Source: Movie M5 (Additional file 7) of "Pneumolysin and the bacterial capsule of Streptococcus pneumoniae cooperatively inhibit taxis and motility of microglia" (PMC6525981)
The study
The authors expose mouse brain glia, in acute brain slices and in primary culture, to lysates of Streptococcus pneumoniae with or without the toxin pneumolysin and the bacterial capsule, and examine the behaviour of microglia.

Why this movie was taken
It is a method check in untreated conditions. The cells are a primary mixed culture of astrocytes and microglia from the cortex of newborn C57BL/6 mice, mock-treated (no bacterial lysate), at 37 °C. Grey is transmitted light, in which both cell types are unlabelled. Red is immunostaining for Iba1, a marker of microglia. The staining was done after fixation, shortly after the time-lapse, and that one image is laid over the live series, so red is not a live signal. Single panel. The caption gives 60 min at 30 s intervals, but the file has only 31 frames, so the real time between frames is uncertain. No clock or scale bar is visible in the frames supplied.

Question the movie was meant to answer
How do the cells seen in transmitted light, and their behaviour over time, relate to the Iba1 staining?

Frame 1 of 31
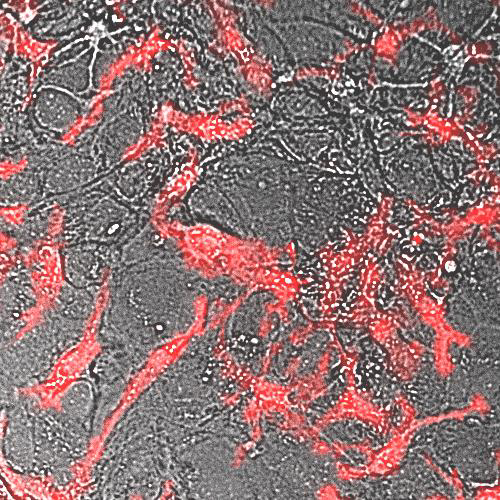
Two glial partners share this culture. Astrocytes spread into a flat, adherent sheet, and microglia, the brain's resident macrophages, live on and among them. In other work, microglia continually remodel their actin-rich edges to crawl, probe neighbours and engulf debris, and Iba1 is an actin-bundling protein linked to ruffling and phagocytosis, while confluent astrocytes mostly stay put. No bacterial lysate is present, so the movie probes baseline behaviour and asks whether the motile cells are the Iba1-positive ones.

The microglia are already polarised and varied: several are long and bipolar, others branch, and in the centre they crowd into an interlaced cluster whose individual borders are hard to assign. Their bodies hold many refractile granules, probably lysosomes, phagosomes or lipid droplets. Between them lie broad, smooth, Iba1-negative areas with faint oval outlines, probably astrocyte cytoplasm and nuclei. A few Iba1-negative cells extend thin, bright, branched processes; these could be stellate astrocytes or contaminating oligodendrocyte-lineage cells.

Because Iba1 marks where microglia ended up, granular patches beside the central stain that lack it may be microglia that have yet to move, or granular astrocytes. One frame cannot show motility, so later frames must decide.

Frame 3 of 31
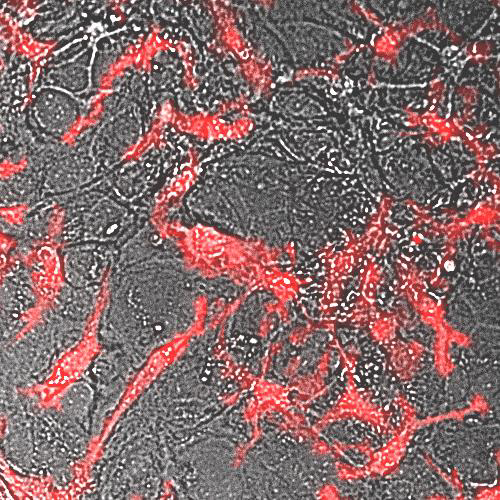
The microglia adjust their edges in these first steps while their bodies stay put. The branched Iba1-positive cell below the cluster loses a curled, bright tip beside its lower process within one step, probably a ruffle or process tip folding flat. The left bipolar cell carries a dark branch, roughly as long as its body, that curves around the oval Iba1-negative outline below it. The later stain leaves this branch out, so it is either a microglial process still to be withdrawn or a raised astrocyte border.

Within the Iba1-positive bodies, the refractile granules rearrange, most noticeably in the large central microglia and the two bipolar cells. This probably reflects vesicles carried along microtubules together with small surface movements, as in other macrophages. The broad, smooth Iba1-negative territories keep their outlines and faint oval nuclei, as expected of spread, firmly attached astrocytes.

The fixed Iba1 overlay cannot report movement. The granular Iba1-negative patches beside the cluster persist, so their identity remains open.

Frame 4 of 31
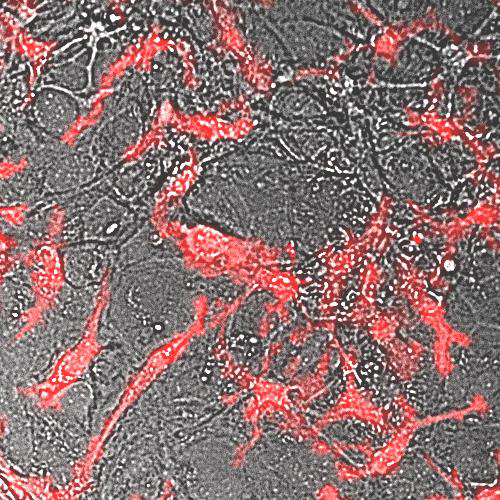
The microglia keep their contents moving while staying in place. Inside the large central Iba1-positive cell, granules shift around a rounded area that is probably its nucleus, and those at the broad end of the left bipolar cell regroup. The curved bright outline in the microglia at the left margin holds its shape, so it is probably a standing fold or the rim of a large vacuole rather than a row of moving vesicles. A single step cannot separate directed vesicle transport from local ruffling or a slight focus change.

The dark branch of the left bipolar cell is still stretched around the oval outline below it. The neighbouring smooth territory keeps its border and faint internal striations, probably astrocyte stress fibres, so the astrocyte sheet is not being pulled or displaced.

The granular Iba1-negative patch within the cluster also changes its pattern, which fits live microglial cytoplasm that later moved away, though granular astrocytes remain possible.

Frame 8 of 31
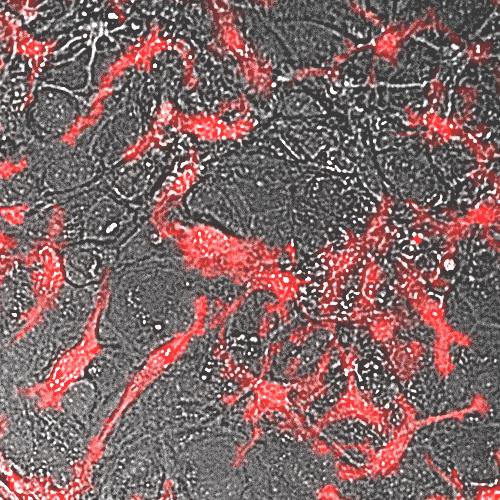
The left bipolar microglia probably withdraws a process. Its dark branch, which curved around the oval Iba1-negative outline below, stays extended until the last step and then almost disappears, leaving a short stub at the cell's shoulder. The branch lies outside the later stain, which fits retraction before fixation, although it could have flattened or have been a raised astrocyte border. The oval outline and nearby refractile bodies remain clear, so a general loss of focus does not explain it.

In the large central Iba1-positive cell, the bright rim around the probable nucleus gives way to scattered granules. Granules in the blunt-ended cell turn over rapidly, but those in the narrow neck below it change little more than the neighbouring astrocyte's texture. Microglia therefore differ in how mobile their contents are.

The Iba1-negative sheet keeps its borders, nuclei and refractile bodies. The bright core of the stellate Iba1-negative cell softens at the end, so a slight focus shift probably contributes, and part of the nuclear-rim change may be optical too.

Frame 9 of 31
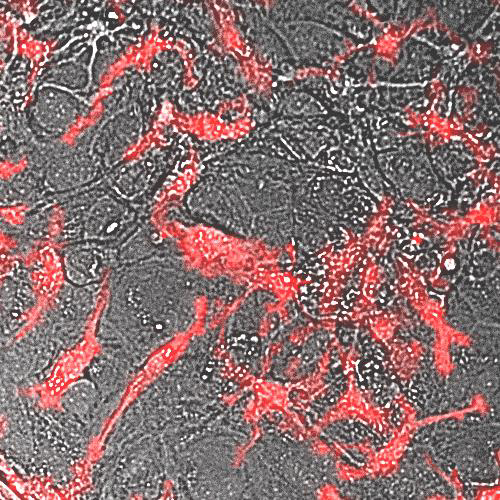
The glia did little over this single step: the microglia again rearranged their contents without travelling, and the astrocyte sheet held still. In the narrow neck of the large central Iba1-positive cell, the granules stay crowded at the same end and change only in fine arrangement, which argues against net transport toward the cell body. The microglia at the left margin keep their arched outline while the granules beneath it redistribute, consistent with local organelle movement.

Around them, the Iba1-negative cells keep their borders, oval nuclei and fine peripheral striations, so microglial activity is not visibly deforming their neighbours. The core of the stellate Iba1-negative cell brightens again with its branches unchanged, supporting the earlier reading that its softening was optical.

Within the cluster, curved bright edges sharpen in unstained gaps between Iba1-positive processes. These may be ruffling microglial margins, but one step with a possible focus change cannot establish that or identify their owners.

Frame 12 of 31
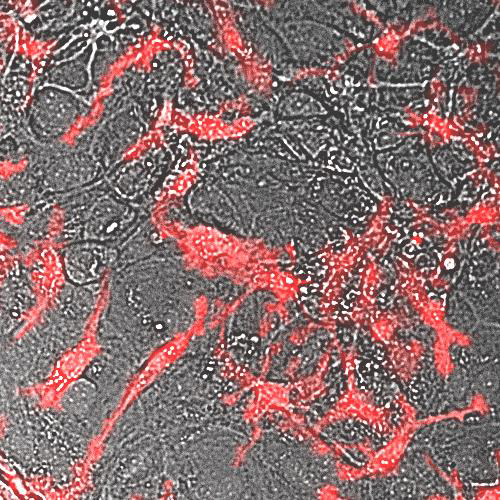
The right bipolar microglia changes shape along its long lower process. The paired bright and dark edges that made this tail stand out fade over these steps, leaving a thin strand, while the body becomes a more compact spindle. The later Iba1 stain still covers the whole tail, so the process probably flattened against the sheet rather than being withdrawn. In the left bipolar cell, by contrast, the remnant of the unstained branch almost vanishes.

A pale, straight streak also appears along the stained lower process of the microglia at the left margin, probably a process thickening or a fold of its membrane. At the tip of the blunt-ended cell, a small pale flap shows just beyond the stain by the last step. If real, it is probably a lamellipodium or ruffle, but it is too faint to be sure.

The astrocyte sheet holds its borders and nuclei. Its striations weaken while a neighbouring nucleus gains a crisper rim, which suggests a slight focus shift rather than fibre disassembly.

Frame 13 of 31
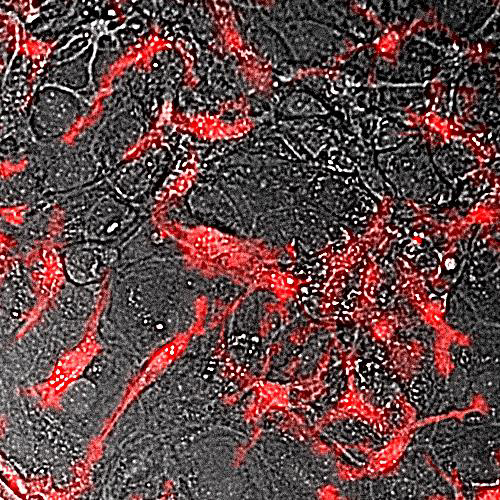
The microglia continue to shuffle organelles and work their edges. In the cell near the left margin, granules that had followed the arched edge now look more scattered, and the pale, straight streak along its stained lower process becomes clearer, which fits a process or fold thickening there. Beside the right bipolar cell, a small bright hook appears against the body's margin where nothing distinct lay before. It lies outside the later stain and may be a tiny ruffle or bleb; one step cannot tell.

In the two bipolar cells, granules keep to the same stretches and change mainly in fine arrangement, suggesting short, local vesicle movements.

The pale flap reported beyond the blunt end of the Iba1-positive cell is no longer distinct. Transmitted light also darkens across the whole field, so I would not count it as a confirmed protrusion. The astrocyte territories, their nuclei and the refractile bodies among them hold position.

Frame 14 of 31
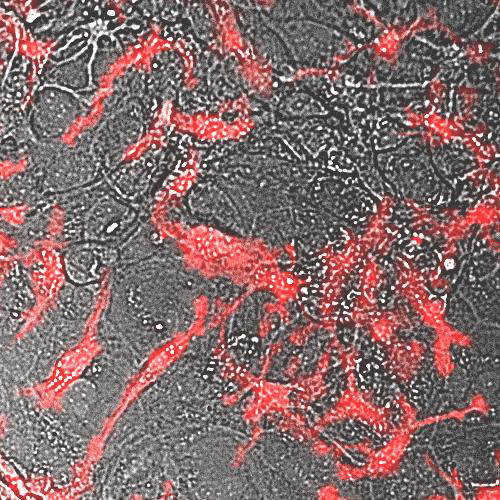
The microglia again stir their contents without moving. In the left-margin cell, granules that formed short streaks now appear as separate dots, while in the two bipolar cells each granule group keeps to its own stretch. With the cell shapes steady, this looks like short-range jostling of probable lysosomes or phagosomes rather than delivery toward a growing tip. The blunt-ended cell turns over its granules most strongly.

The dark, rounded profile in the notch near that cell's blunt end coincides with an unstained gap in the fixed Iba1 image, so it is no evidence for an uptake cup in the living cell. The small bright hook against the right bipolar cell's margin persists, which makes it more likely to be a real membrane fold or bleb.

The astrocytes keep their nuclei and borders. Transmitted light brightens again overall, so the previous darkening was optical.

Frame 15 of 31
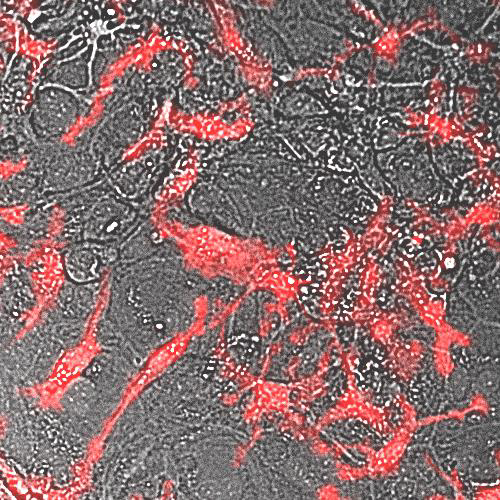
The microglia reorganise strongly over this step while the astrocytes barely change. The blunt-ended cell and the broad end of the left bipolar cell rearrange most of their granules, and the large central and left-margin cells also change more than in the preceding steps. The chain of refractile bodies and the astrocyte territories alongside keep their pattern. Nearly all microglia change together, so this step may cover a longer interval than its neighbours.

At the margin of the right bipolar cell, the small bright hook rounds up into a ring with a dark centre. It could be a bleb, a folded ruffle or a vesicle-like body, but transmitted light alone cannot say which.

In the cluster, the granular Iba1-negative patch between the stained processes regroups within the same area, less than the most active stained cells. That keeps open whether it is microglial cytoplasm, a granular astrocyte or overlying material. In the forked Iba1-positive cell, granules rearrange in the body while both arms stay almost granule-free.

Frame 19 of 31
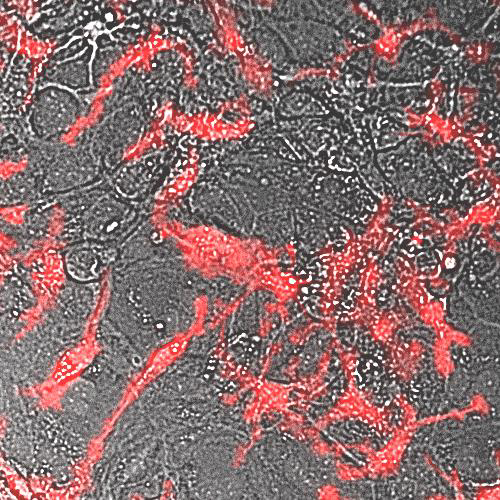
The microglia keep remodelling internally beside a stationary astrocyte. In the blunt-ended Iba1-positive cell, granules form a new arrangement at nearly every step. Those in the neck below change far less, only slightly more than the astrocyte texture, so they are more confined. In the astrocyte territory alongside, a round granule stays in place and the straight striations keep their positions. That contrast supports real organelle movement or surface ruffling in the microglia, probably driven by microtubule motors and actin.

The ring-like body against the right bipolar cell persists through these steps, so it is a lasting structure rather than a flicker. It may be a bleb, a membrane fold or a released vesicle. At the broad end of the left bipolar cell, the granules pack into a compact triangle.

Focus still contributes, since an oval nuclear outline beside the neck sharpens. I would therefore not read the reduced granularity of the left-margin microglia as loss of vesicles. A short bright line in the blunt-ended cell appears and fades too briefly to establish a ruffle.

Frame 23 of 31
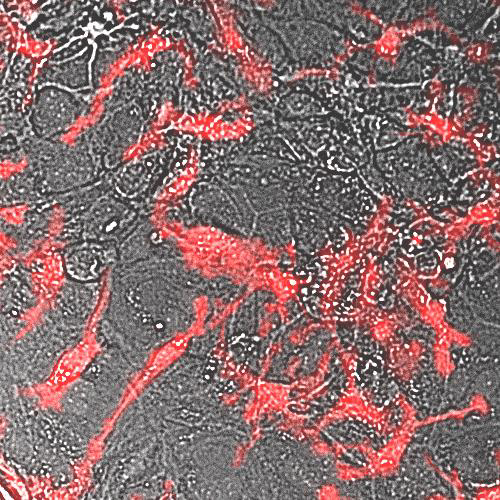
The right bipolar microglia begins to shift its cell body along its own process. The granules at its upper and lower ends move together toward the upper tip, while the refractile chain on the neighbouring astrocyte stays fixed, so this is neither drift nor random jostling. In other migrating cells, actomyosin pulls the nucleus and its attached organelles along an anchored process, and this may be the same.

The ring-like body resting against that cell's margin disappears in one step and does not return. It had formed at the margin, so it may have been a ruffle or bleb that collapsed; a detached or engulfed vesicle is also possible, and nothing is seen entering the cell.

Between the blunt-ended cell and the neck, short bright lines join into a more continuous edge, probably a ruffling margin. Granules in the neck keep much of their arrangement.

The astrocyte keeps its round granule and branching striations, which grow clearer and fit stable stress fibres better than new assembly.

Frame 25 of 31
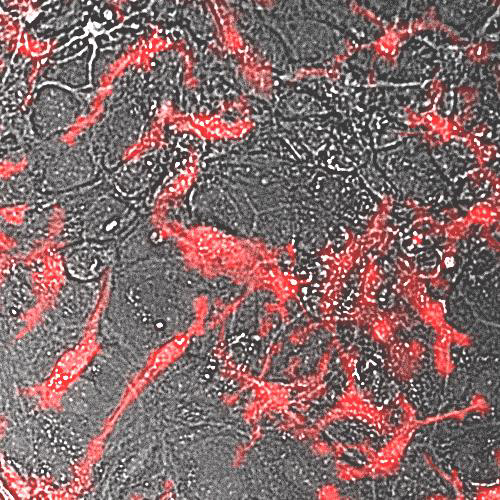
The blunt-ended microglia works its margin while the right bipolar cell continues to shift. A bright line with a dark border curves between the blunt-ended cell and the granule-filled neck below it, changing course from one step to the next. That is what a ruffling or sliding cell edge would look like, though the owner of the edge is uncertain where the two cells meet. In the right bipolar cell, the upper granule group moves slightly closer to the upper tip.

In the cluster, the granular Iba1-negative patch keeps its zigzag of refractile material in the same area while smaller granules around it rearrange, so the zigzag is probably a fold or an organelle clump. The forked Iba1-positive cell stays in place with granule-poor arms. The thin strand beyond its tip does not advance, so I would not call it new outgrowth.

The astrocyte territory above the large central microglia keeps its branching striations and round granule, so the sheet remains anchored.

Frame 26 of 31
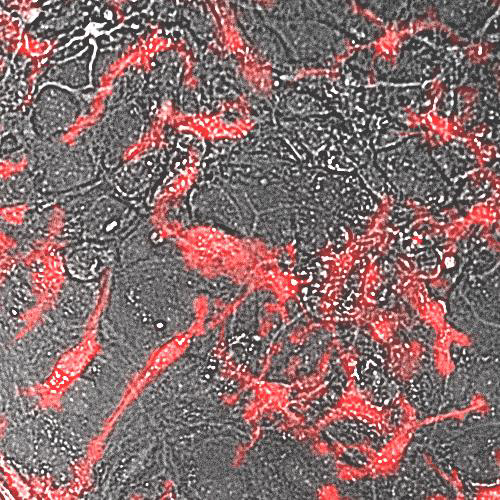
The microglia in the cluster keep shuffling their contents at different rates from place to place, and none advances. In the granular, Iba1-negative patch, the zigzag keeps nearly the same shape and position while smaller granules around it regroup. A structure that persists like this is more likely a membrane fold, a cell edge or a clump of organelles than a chance alignment of moving vesicles, but its owner is still unknown. Higher in the cluster, the granules between the stained processes mostly keep their places, so crowding and brightness alone do not mean rapid traffic.

The blunt-ended cell remains more active: the line between it and the neck now curves closely around the granules at the neck's upper end, and its dark lower border follows the edge of the later stain.

The forked Iba1-positive cell holds its position, and the thin strand beyond its tip neither lengthens nor shifts. The adjoining astrocyte territory also stays still, so the microglial activity is not visibly pulling on it.

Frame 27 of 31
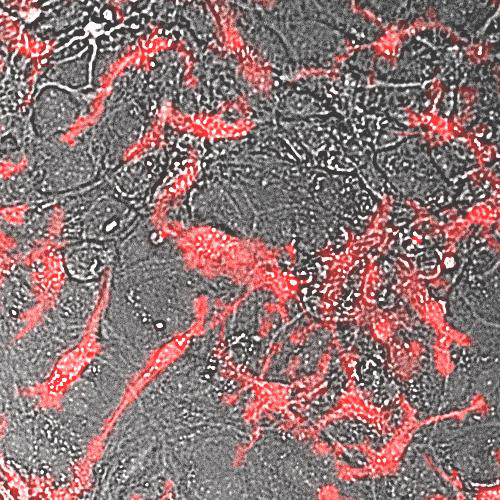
The microglia in the cluster keep moving their contents, but not everywhere at the same rate. Where the large central Iba1-positive cell meets the crowded processes, granules and short curved edges regroup modestly, and a small rounded outline becomes clearer just beyond its tip. This fits organelle shuffling or brief membrane folding, though one step cannot establish a ruffle or an uptake cup.

In contrast, the bright granule group in the neighbouring bipolar microglia keeps its arrangement and so travels as a unit with the cell body, perhaps tethered near the nucleus. The granular Iba1-negative patch at the cluster edge facing that cell also keeps its main clumps. Its granules are less mobile than those at the junction, so granularity alone does not identify live microglia; an astrocyte or settled debris remains possible.

The smooth oval areas within the cluster, and the strand between them, stay in place, so the local activity is not visibly deforming these neighbours.

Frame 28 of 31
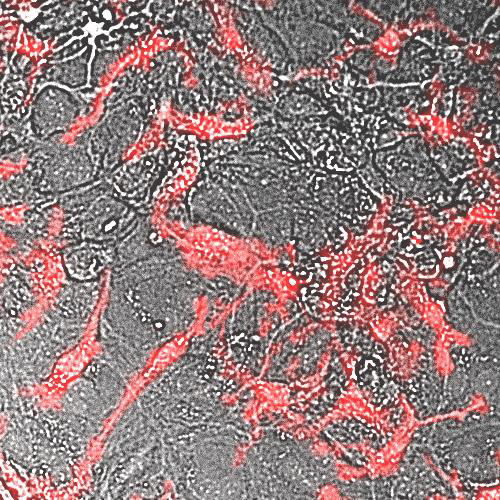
The blunt-ended microglia and the granule-filled neck below it gain sharper margins. A straight bright line appears along the lower side of the blunt-ended cell, just inside the edge of the later stain, and the neck's upper end becomes a smooth, rounded outline packed with granules. The two cells probably press or slide against each other here, with membrane folding up along the contact; extra contrast in this brighter frame exaggerates the effect.

In the left bipolar cell, clumped granules at the broad end separate into more distinct dots. In the right one, the compact group near the upper end changes only slightly. Neither moves along its process over this step, which fits local shuffling of probable lysosomes or phagosomes.

On the smooth astrocyte territory between the bipolar cells, the chain of refractile bodies keeps its order and spacing, so the microglia are neither collecting it nor pulling visibly on the cell beneath.

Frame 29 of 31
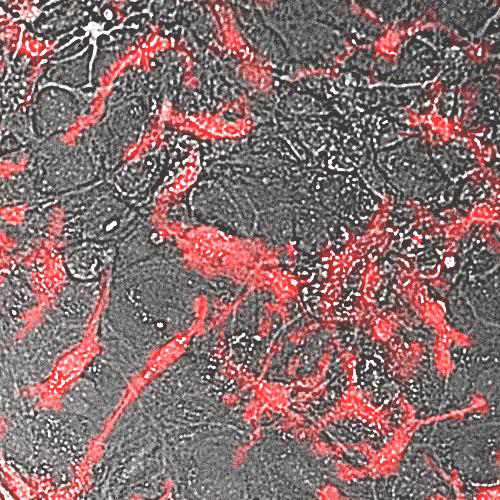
The blunt-ended microglia extends the sharp line along its lower side: it now runs obliquely across the body and on toward the blunt end as one continuous edge. This is probably a membrane fold or ruffle lying over the cell, since a row of separate vesicles would not link up so evenly. The neck below keeps its rounded, granule-packed end.

In the left bipolar cell, the dots at the broad end regroup into short, joined clumps. In the right cell, the granule group near the upper end loosens slightly without moving. Regrouping within the same region fits back-and-forth movement of probable lysosomes or phagosomes, although the drop in brightness at this step may hide some granules.

A fine, straight line runs from the astrocyte territory across the right cell's narrow waist. It is probably an astrocyte stress fibre or border, which would mean that the two cells overlap there. The line and the refractile chain keep their positions, so the microglia are not visibly pulling on the sheet.

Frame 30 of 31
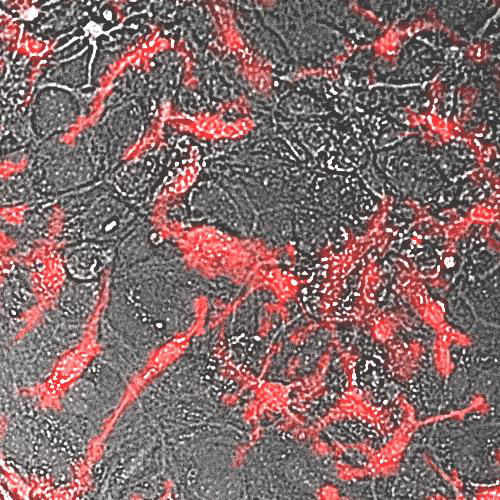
The blunt-ended microglia keeps its bright edge through this step. The line now reaches back to the base of the cell, arching over its inner end and dropping toward the lower side near the blunt tip. Lasting from step to step while changing its course, it behaves like a membrane fold or ruffle rather than a chance row of granules. The neck below keeps a rounded, granule-filled end and shows no net movement.

Inside the large central microglia, the short bright streaks become fainter and more scattered without a change in the cell's outline, which fits short-range jostling of probable lysosomes or phagosomes.

The astrocyte territory between them keeps its branching striations, so its probable stress fibres remain anchored. However, small granules also stand out more in this Iba1-negative cell, and the oval nucleus above it gains a clearer rim. A slight focus shift therefore probably contributes, and the fainter streaks should not be read as vesicle loss.

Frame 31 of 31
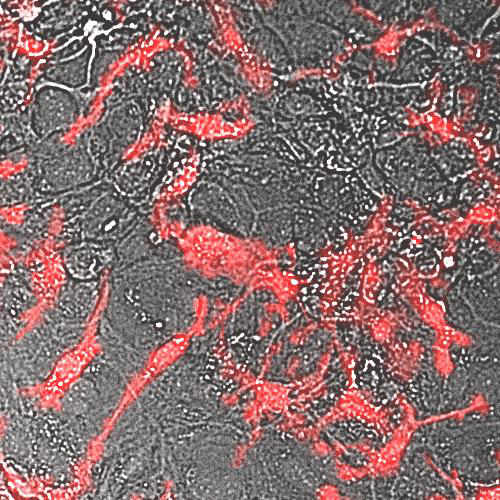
The microglia end the series still reorganising. In the blunt-ended Iba1-positive cell, the long bright line breaks up: one stretch stays along the lower edge near the blunt tip, while pale oblique bands cross the body. A fold that forms and subsides within a few steps fits ruffling, and the cell's dark lower border follows the stain. The right bipolar cell's body sits nearer its upper tip than it did earlier, with a thin process behind it, and the stain covers both.

The astrocyte alongside keeps its round granule and branching striations.

This last frame is closest to fixation, and the stain fits the bipolar, forked, blunt-ended and large central cells, supporting their identity as microglia. The granular patches in the cluster remain unstained, which weakens my earlier suggestion that they were microglial cytoplasm about to move away. Rapid turnover of granules and edges therefore tracks Iba1 well across the field, whereas simply being granular does not.

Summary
In this untreated culture, microglia stay busy on a flat, firmly attached astrocyte sheet. No cell crossed the field, but several microglia changed shape. In frames 1–7 the left bipolar cell carried a dark branch, which nearly vanished by frame 8 and was gone by frame 13, probably by retraction. The right bipolar cell lost the refractile edges of its lower tail between frames 8 and 14. From about frame 20 its body crept toward its upper tip, by roughly a quarter of the distance between its two granule groups, while refractile bodies on the astrocyte beside it stayed fixed. A small ring formed at its margin by frame 15 and vanished after frame 20. In frames 21–31 the blunt-ended cell worked its lower edge, raising a line that was most continuous in frames 29–30. Throughout, Iba1-positive cells rearranged granules, probably lysosomes, phagosomes or lipid droplets. In other work, untreated microglia show membrane waves balanced in all directions (PMC9418233). The astrocytes kept their borders, nuclei and probable stress fibres. Thirty-one frames would span 15 min at 30 s intervals, or 60 min at about 2 min, and some steps (such as 14–15) show larger changes than others, so I cannot give speeds.

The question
Largely yes: the changeable cells are the Iba1-positive ones. In areas of similar texture, the step-to-step similarity (correlation) of the live pattern averaged 0.73 under the stain and 0.88 in unstained areas, and rate of change alone ranked stained above unstained points about 86% of the time (50% is chance). Compact bipolar, forked and blunt-ended bodies lie under the stain, while smooth, anchored territories are unstained and probably astrocytes. The match is imperfect. Parts of the cluster are stained yet quiet, and unstained areas around the blunt end and in one cluster patch change noticeably, possibly as thin microglial ruffles. Granularity alone is a poor guide. The stain records only the final shape: the left bipolar cell's early branch is absent from it. Focus adds to some changes, and without an astrocyte marker the Iba1-negative cells are identified only by appearance.

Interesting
1. The dark branch of the left bipolar cell lies outside the stain and disappears around frame 8. Retraction is likely, but flattening or an astrocyte border could look alike. Live Cx3cr1-GFP imaging followed by Iba1 staining of the same cell would decide.

2. The right bipolar cell's body moves along its process while the tail stays covered by stain, so shifting the nucleus and organelles may precede retraction of the tail. The movement is clear; the mechanism is a guess. A nuclear dye with myosin II inhibition would test it. The ring at its margin could be a bleb, a ruffle or a vesicle; uptake is unproven, and a membrane dye would help.

3. Granular Iba1-negative patches persist in the cluster. One at the cluster edge is as still as the astrocytes; another, between stained processes, changes nearly as much as the microglia. They may be different things: granular astrocyte or debris, and Iba1-low microglia. GFAP and Iba1 staining with z-stacks, after live imaging, would separate these.

